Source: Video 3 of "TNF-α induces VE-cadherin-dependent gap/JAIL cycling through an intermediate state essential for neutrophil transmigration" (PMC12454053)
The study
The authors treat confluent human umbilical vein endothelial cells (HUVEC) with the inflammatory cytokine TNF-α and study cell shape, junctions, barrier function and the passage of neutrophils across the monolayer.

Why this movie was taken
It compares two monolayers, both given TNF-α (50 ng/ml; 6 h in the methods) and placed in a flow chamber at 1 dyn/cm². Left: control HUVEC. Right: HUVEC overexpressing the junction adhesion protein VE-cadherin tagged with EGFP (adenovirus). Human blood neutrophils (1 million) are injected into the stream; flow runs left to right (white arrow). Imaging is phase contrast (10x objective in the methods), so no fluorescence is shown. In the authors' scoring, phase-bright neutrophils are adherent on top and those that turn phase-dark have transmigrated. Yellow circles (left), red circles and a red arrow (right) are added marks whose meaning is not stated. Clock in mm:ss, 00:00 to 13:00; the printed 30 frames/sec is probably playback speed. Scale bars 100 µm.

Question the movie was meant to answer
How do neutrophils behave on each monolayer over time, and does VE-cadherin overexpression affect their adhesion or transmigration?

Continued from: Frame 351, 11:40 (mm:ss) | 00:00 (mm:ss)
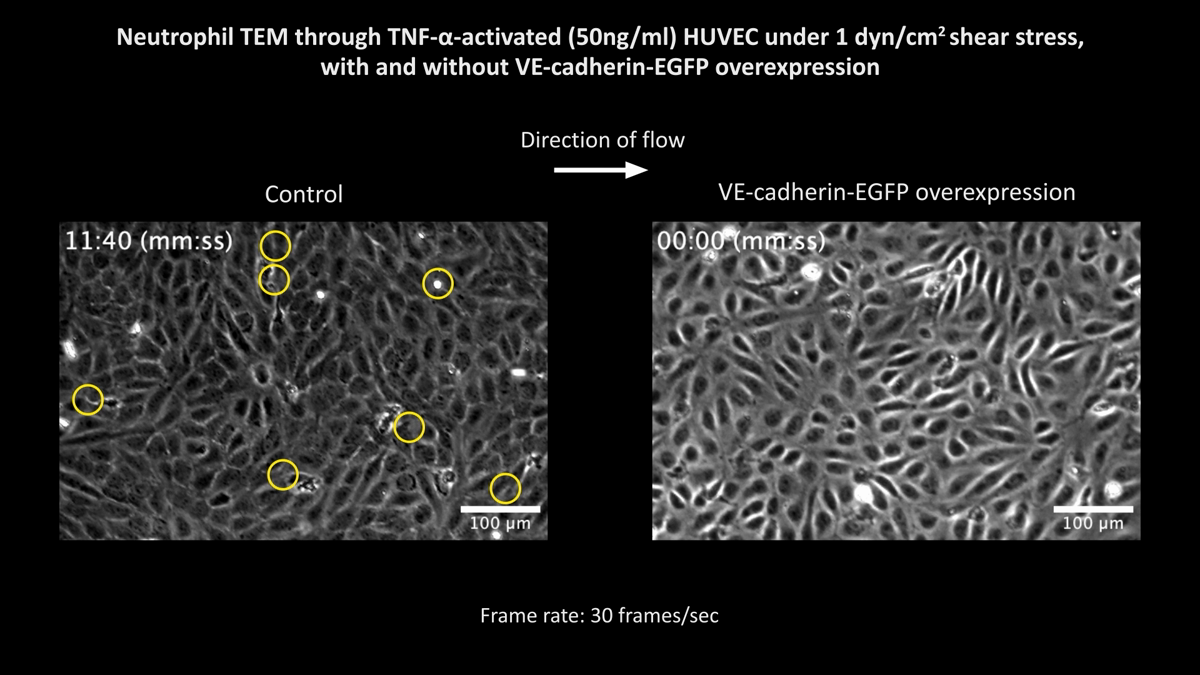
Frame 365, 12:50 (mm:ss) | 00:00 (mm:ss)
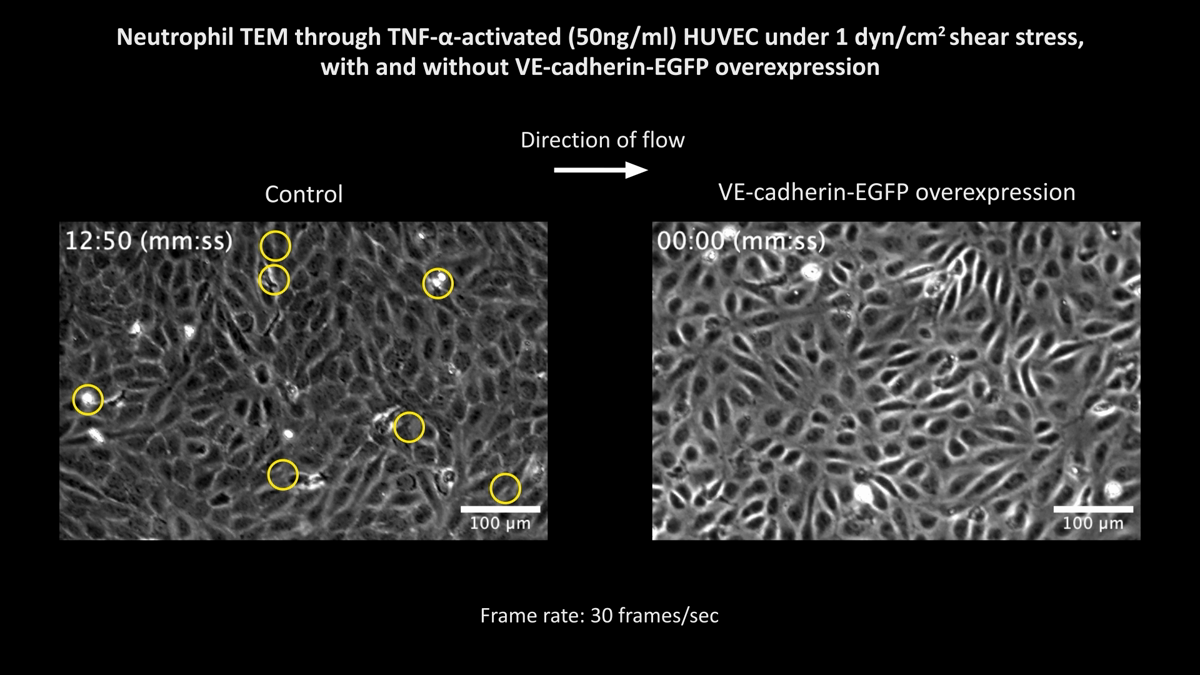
The control endothelium is still recruiting, and its neutrophils now show rolling, arrest, crawling and probably the start of another crossing. The downstream circled neutrophil has stayed compact and bright, but from about 12:10 its bright core narrows, dark streaks appear beside it, and by 12:30 a pale, flattened rim spreads to about 20 µm. This resembles the broadening that came before earlier crossings. The core is still bright at 12:50, so I would call it engaging an exit, not across. A roller complicates the last view: it moves slowly at first, then keeps to one flow line at about 12-15 µm/s from 12:20 and lies against the circled neutrophil at 12:50, giving it a second bright lobe.

Near the upstream edge, a new neutrophil moves about 20 µm in 40 s, partly across the flow, and stops at the spot where an earlier one probably crossed. This hints at a permissive or chemokine-rich patch, but could be chance. Another neutrophil beside it lengthens and creeps, while one farther along holds still for at least 20 s, consistent with integrin-mediated arrest.

The sheet stays closed. The VE-cadherin layer remains at 00:00, so its effect is untested.

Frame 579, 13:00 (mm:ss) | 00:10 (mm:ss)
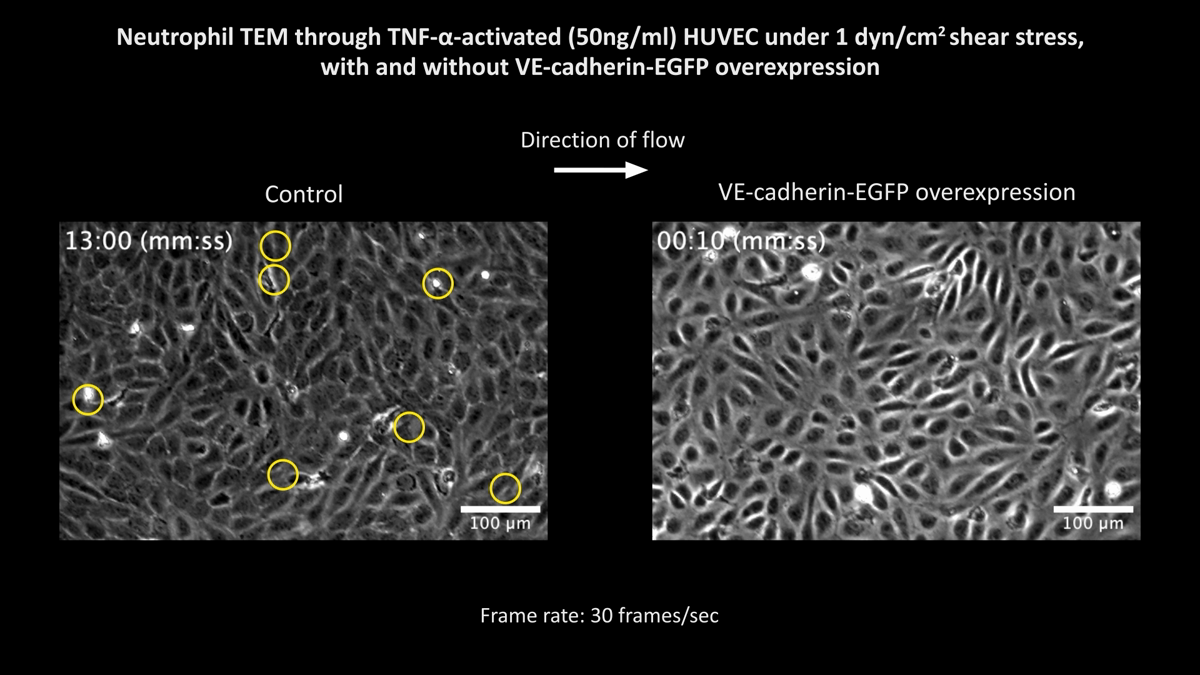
The control endothelium ends its 13-minute record still slowing neutrophils, with one more crossing probably under way but unfinished. The roller has left the downstream circled neutrophil and lies about 55 µm farther along the flow, so touching an adherent cell slowed it without holding it. The circled neutrophil keeps its bright core inside a pale, flattened rim with dark streaks, as a cell partly under the sheet might look, but it is not yet phase-dark. Another neutrophil in mid-field moves about 70 µm downstream (7 µm/s), consistent with selectin-type rolling. Upstream cells mainly change shape, and one shifts about 10 µm, as adherent, probably crawling neutrophils do.

Over the run, about six of the seven circled neutrophils probably crossed within roughly seven minutes of first capture, and the seventh may be starting, through a sheet that stayed closed.

The VE-cadherin clock has now started. At 00:10 this layer is unchanged, with no new captured neutrophils, as the control was at 00:10, when cells had probably not yet arrived. The comparison starts here.

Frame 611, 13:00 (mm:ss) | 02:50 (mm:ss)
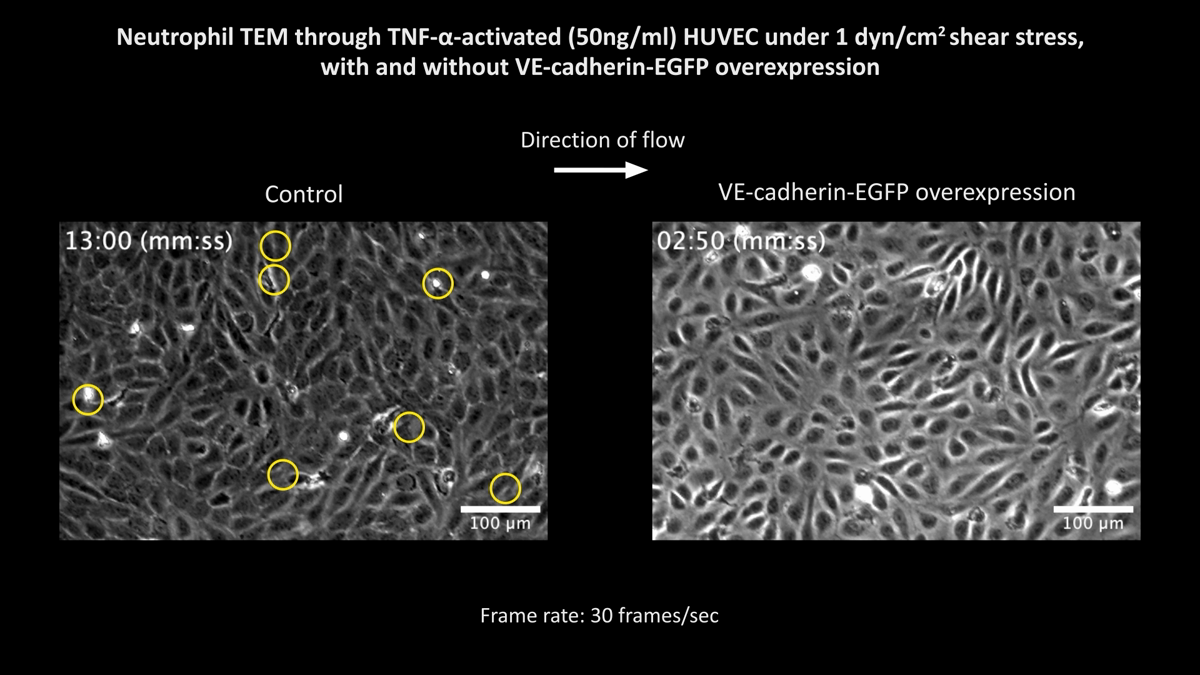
The VE-cadherin-overexpressing endothelium withstands nearly three minutes of flow as a closed sheet and, like the control at the same clock time, has not yet visibly captured a neutrophil. Its cells keep their outlines and neighbours, and the large bright bodies stay in place, as expected of attached dying cells or debris. With no clear compact arrivals or flow streaks, the empty surface most likely reflects delivery delay. It cannot be read as reduced adhesion, nor does it test whether extra VE-cadherin strengthens the junctions, since the control sheet also stayed closed before its neutrophils arrived.

At 02:50 the cell edges and halos soften across the layer, much as in the control at 02:50. Such matched, field-wide timing suggests a shared optical or flow disturbance, perhaps the injected suspension arriving, more than junction remodelling. Control neutrophils appeared at 03:00, so the next minute should begin the capture comparison. The control is now held on its final frame, so its stillness is not biological.

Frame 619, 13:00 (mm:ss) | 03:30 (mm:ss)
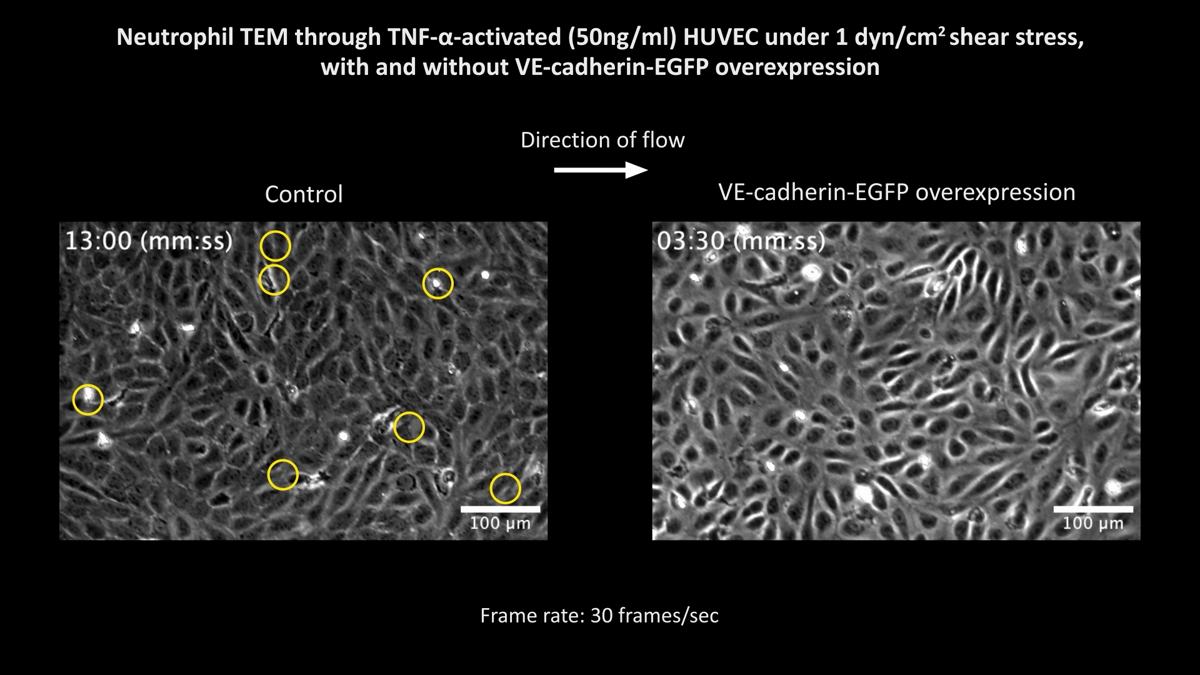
The VE-cadherin-overexpressing endothelium begins capturing neutrophils on almost the same schedule as the control, so extra VE-cadherin does not prevent initial capture. Neutrophils first pass as motion-blurred streaks at 03:00. By 03:10 five compact, phase-bright cells have appeared, and all hold nearly the same places through 03:30. A sixth, near the upstream edge, appears by 03:20 and also holds. One of the five probably travels about 30 µm downstream from 03:00 to 03:10 (3 µm/s), then stops, as in selectin rolling followed by integrin arrest. Another shifts about 7 µm across the flow, too little to call crawling.

The control held about six or seven at 03:20, a similar early number, as expected if capture depends mainly on selectins and ICAM-1; one field per condition cannot exclude a modest difference. All remain phase-bright over a closed sheet, so transmigration is still untested. Cell edges sharpen again by 03:10, supporting an optical cause for the earlier softening.

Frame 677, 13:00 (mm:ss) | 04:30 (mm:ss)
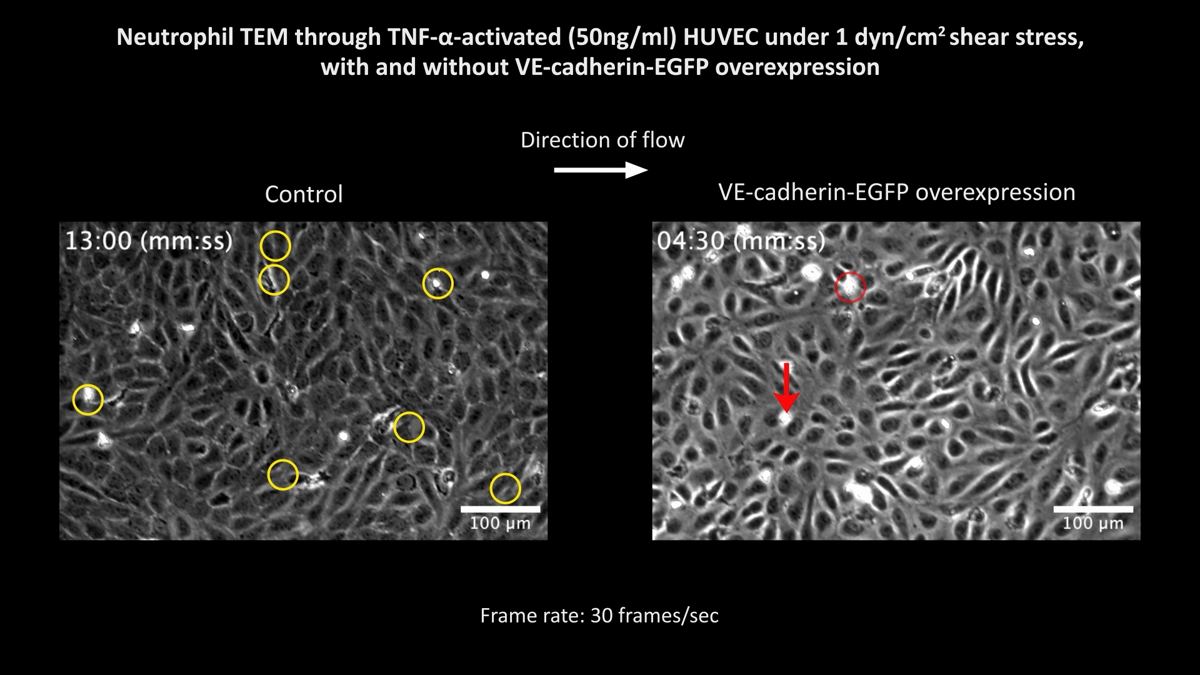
The VE-cadherin-overexpressing endothelium keeps capturing neutrophils, and those already held now move actively on it, so extra VE-cadherin has not blocked arrest or crawling. The neutrophil marked by the arrow has drifted only a little by 03:40, then lies about 15 µm upstream by 04:30 (about 18 µm/min). Flow cannot push it that way, so integrin-dependent crawling is likely, at a pace close to the control's 12-14 µm/min. Two other cells shift roughly 10 µm, partly upstream or across the flow, and one of them looks broader.

Compact bright cells now number about twelve, near the control's early plateau. A blurred streak at 03:40 shows that delivery continues. The circled neutrophil, absent at 03:40, lands as one compact cell by 03:50-04:00 and then broadens in place to about 20 µm by 04:30. In the control, similar broadening came before crossing, so this cell may be engaging an exit.

No cell has clearly darkened in place over the closed sheet. The control's first probable crossing was only beginning around now, so this does not yet show blocked transmigration.

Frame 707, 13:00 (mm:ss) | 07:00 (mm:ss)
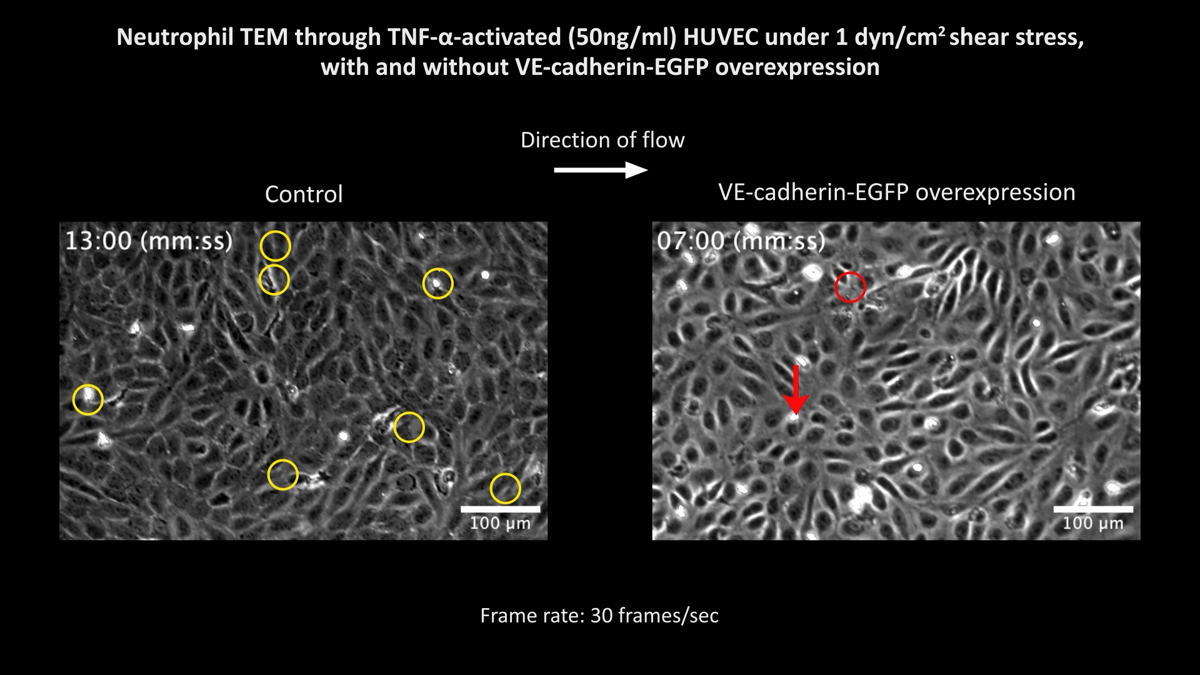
The VE-cadherin-overexpressing endothelium now probably lets a neutrophil through, so extra VE-cadherin does not seal the sheet completely. The circled cell is still bright at 04:50, mostly dark by 05:20, and then an irregular thin outline that travels about 35 µm downstream and across the flow by 07:00 (about 20 µm/min). A washed-off cell would leave no outline, and elsewhere neutrophils under the endothelium are far less round than those on top (PMC8167051), so it has probably flattened and begun crawling beneath the sheet. This repeats the control's broaden-then-darken sequence, at a similar time and speed.

The arrowed neutrophil instead stays compact and bright, turning to creep about 15 µm downstream from 05:20 (roughly 9 µm/min). A neighbour does likewise, while two others crawl 20 µm or more upstream and stall. One of these shrinks for a few frames and then recovers, so it has not crossed. About fourteen captured cells remain phase-bright, so adhesion and migration machinery work, and these cells may be searching longer for an exit. The sheet stays closed; one probable crossing cannot yet establish a lower rate.

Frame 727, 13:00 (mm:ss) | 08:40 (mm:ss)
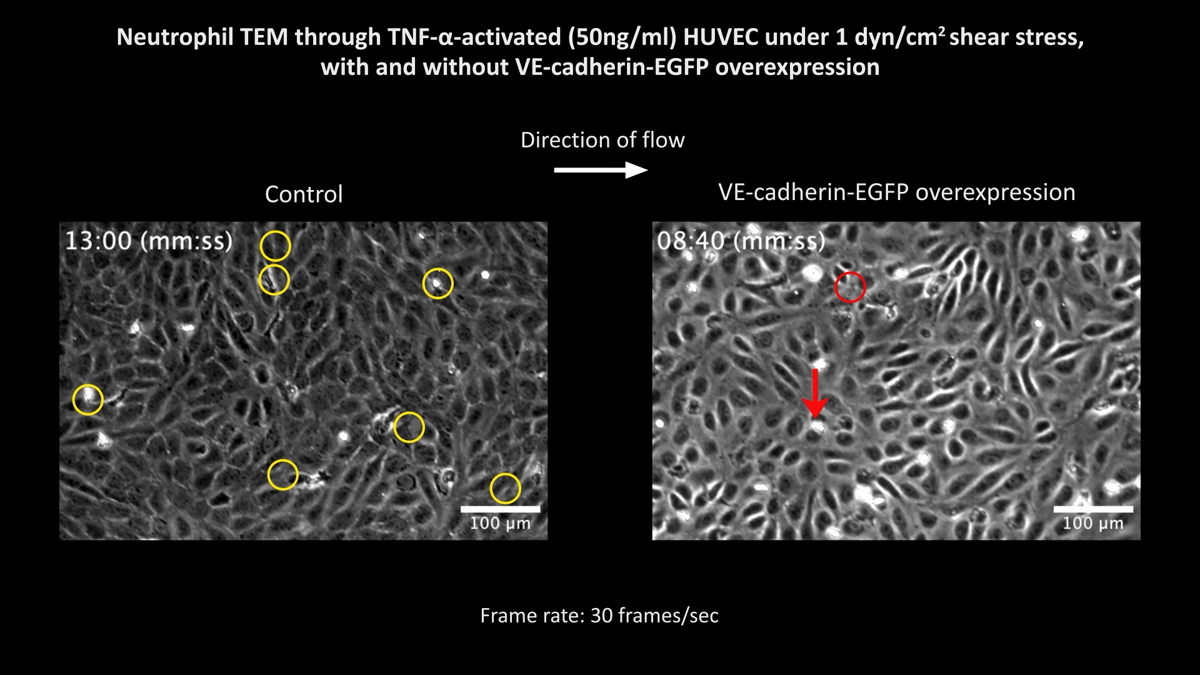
The VE-cadherin-overexpressing endothelium continues to hold neutrophils on its surface, where they crawl without another clear crossing. The arrowed neutrophil creeps steadily about 30 µm, mostly downstream, in 100 s (about 18 µm/min), staying phase-bright but becoming broader. Its neighbour and a mid-field cell each move about 20 µm downstream, another near the upstream edge travels similarly and lengthens, and a compact cell farther downstream barely moves. Endothelial landmarks stay fixed, and these speeds are far below rolling, so this is probably integrin-dependent crawling biased by flow, with some passive slipping possible.

The circled neutrophil remains dark, and its irregular outline moves about another 20 µm downstream and across the flow, supporting active crawling beneath the sheet.

By this clock time, about five control neutrophils had crossed or were darkening, against one here, despite similar early capture, and about fourteen cells stay phase-bright here against about five on the control. This begins to suggest a block at the exit step: extra VE-cadherin may make junctions harder to open, prolonging the search. Some control cells also let go or left the view, so bright-cell counts alone are not a crossing rate. One field per condition and uncertain crossings keep this tentative.

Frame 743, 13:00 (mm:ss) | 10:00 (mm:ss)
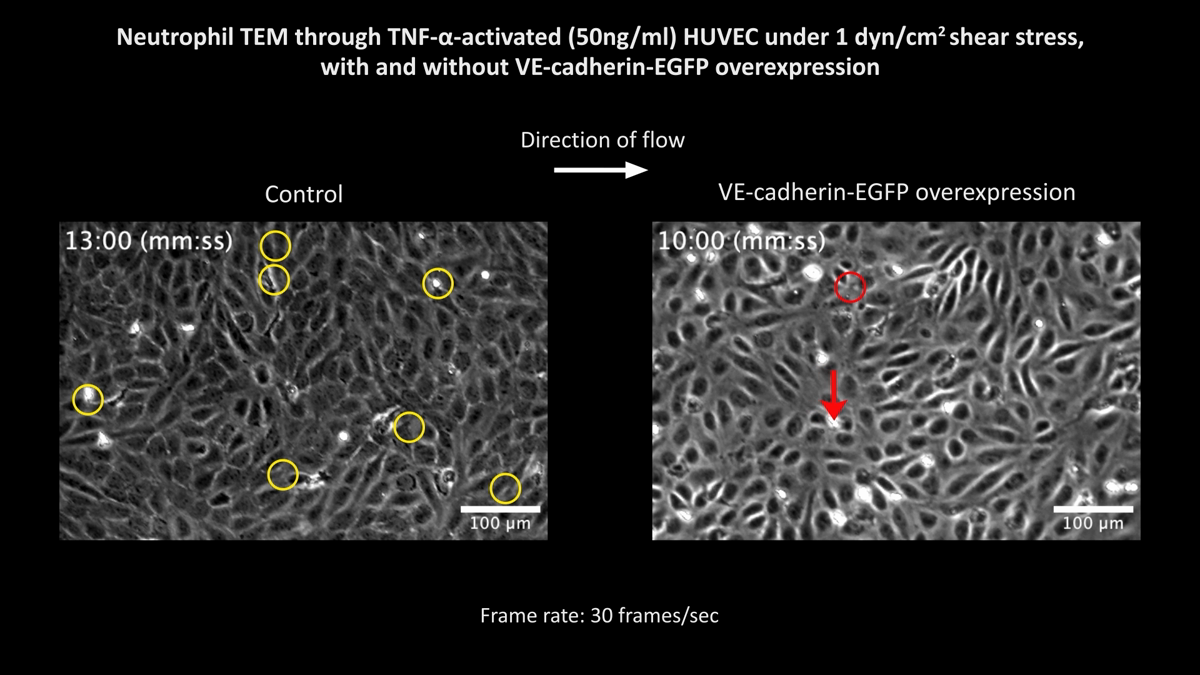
The VE-cadherin-overexpressing endothelium still keeps its arrowed neutrophil on the surface, although this cell may now be starting to engage an exit. It creeps about 20-25 µm downstream in 80 s (about 17 µm/min), matching its earlier pace, so its adhesion and crawling machinery remain active. Until 09:30 it is broad and bright; by 09:50 its bright area has shrunk, and it is still small but phase-bright at 10:00. That could mean part of the cell has slipped under the endothelium, or that it has changed shape while crawling, so I would not count a crossing yet.

Its neighbour barely moves and also looks smaller and dimmer by 10:00, with the same ambiguity. The circled neutrophil stays dark and turns: its irregular outline moves about 25 µm, across the flow and partly upstream. Debris dragged by the stream could not do that, so this strongly supports an active neutrophil crawling beneath the sheet.

The sheet remains closed. About six control neutrophils had crossed or nearly crossed by this clock time, against one clear candidate here, which still favours a slower exit step. If both dimming cells complete their crossing, the better reading would be delay rather than a block.

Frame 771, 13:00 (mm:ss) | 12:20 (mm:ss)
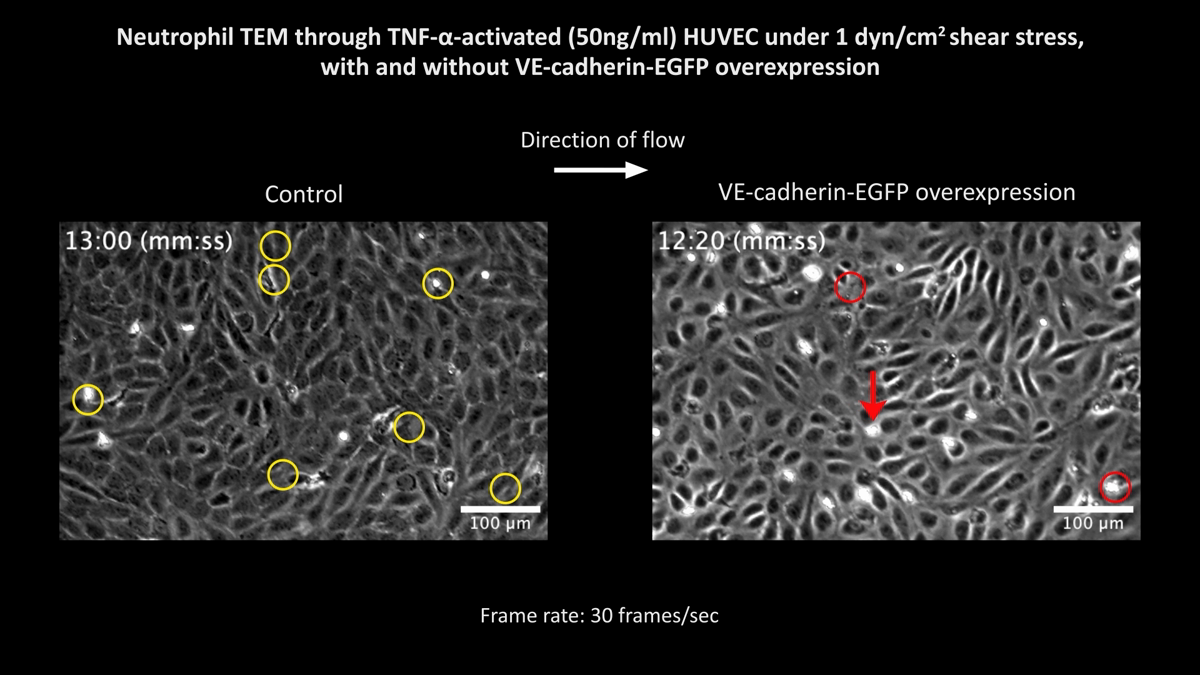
The VE-cadherin-overexpressing endothelium still holds its neutrophils on the surface, where they keep crawling, and no new crossing is clear over these 140 s. The arrowed neutrophil creeps until 10:20, then moves about 30 µm downstream in a single 10 s step (about 3 µm/s, a rolling speed), so its grip probably loosened for a moment. It then slows to roughly 7 µm/min. Its bright area enlarges, shrinks and recovers while the cell stays phase-bright, so the dimming at 10:00 was probably a shape change, not the start of crossing.

Two neighbours move about 25-30 µm, mainly downstream. Another travels about 20 µm upstream, which requires active crawling, so poor motility does not explain the low crossing rate. The neutrophil that crossed keeps crawling under the sheet, changing shape and turning downstream again.

The newly circled site near the downstream edge is a meeting of two bodies. A bright body, probably debris or a dying cell, has lain there since time zero, and a neutrophil crawls mostly upstream to it and merges with its outline by about 11:20. The pair is compact and still bright at 12:20, so I would not count a crossing.

With about six probable control crossings by this clock time against one clear one here, restricted junction opening remains the likeliest explanation.

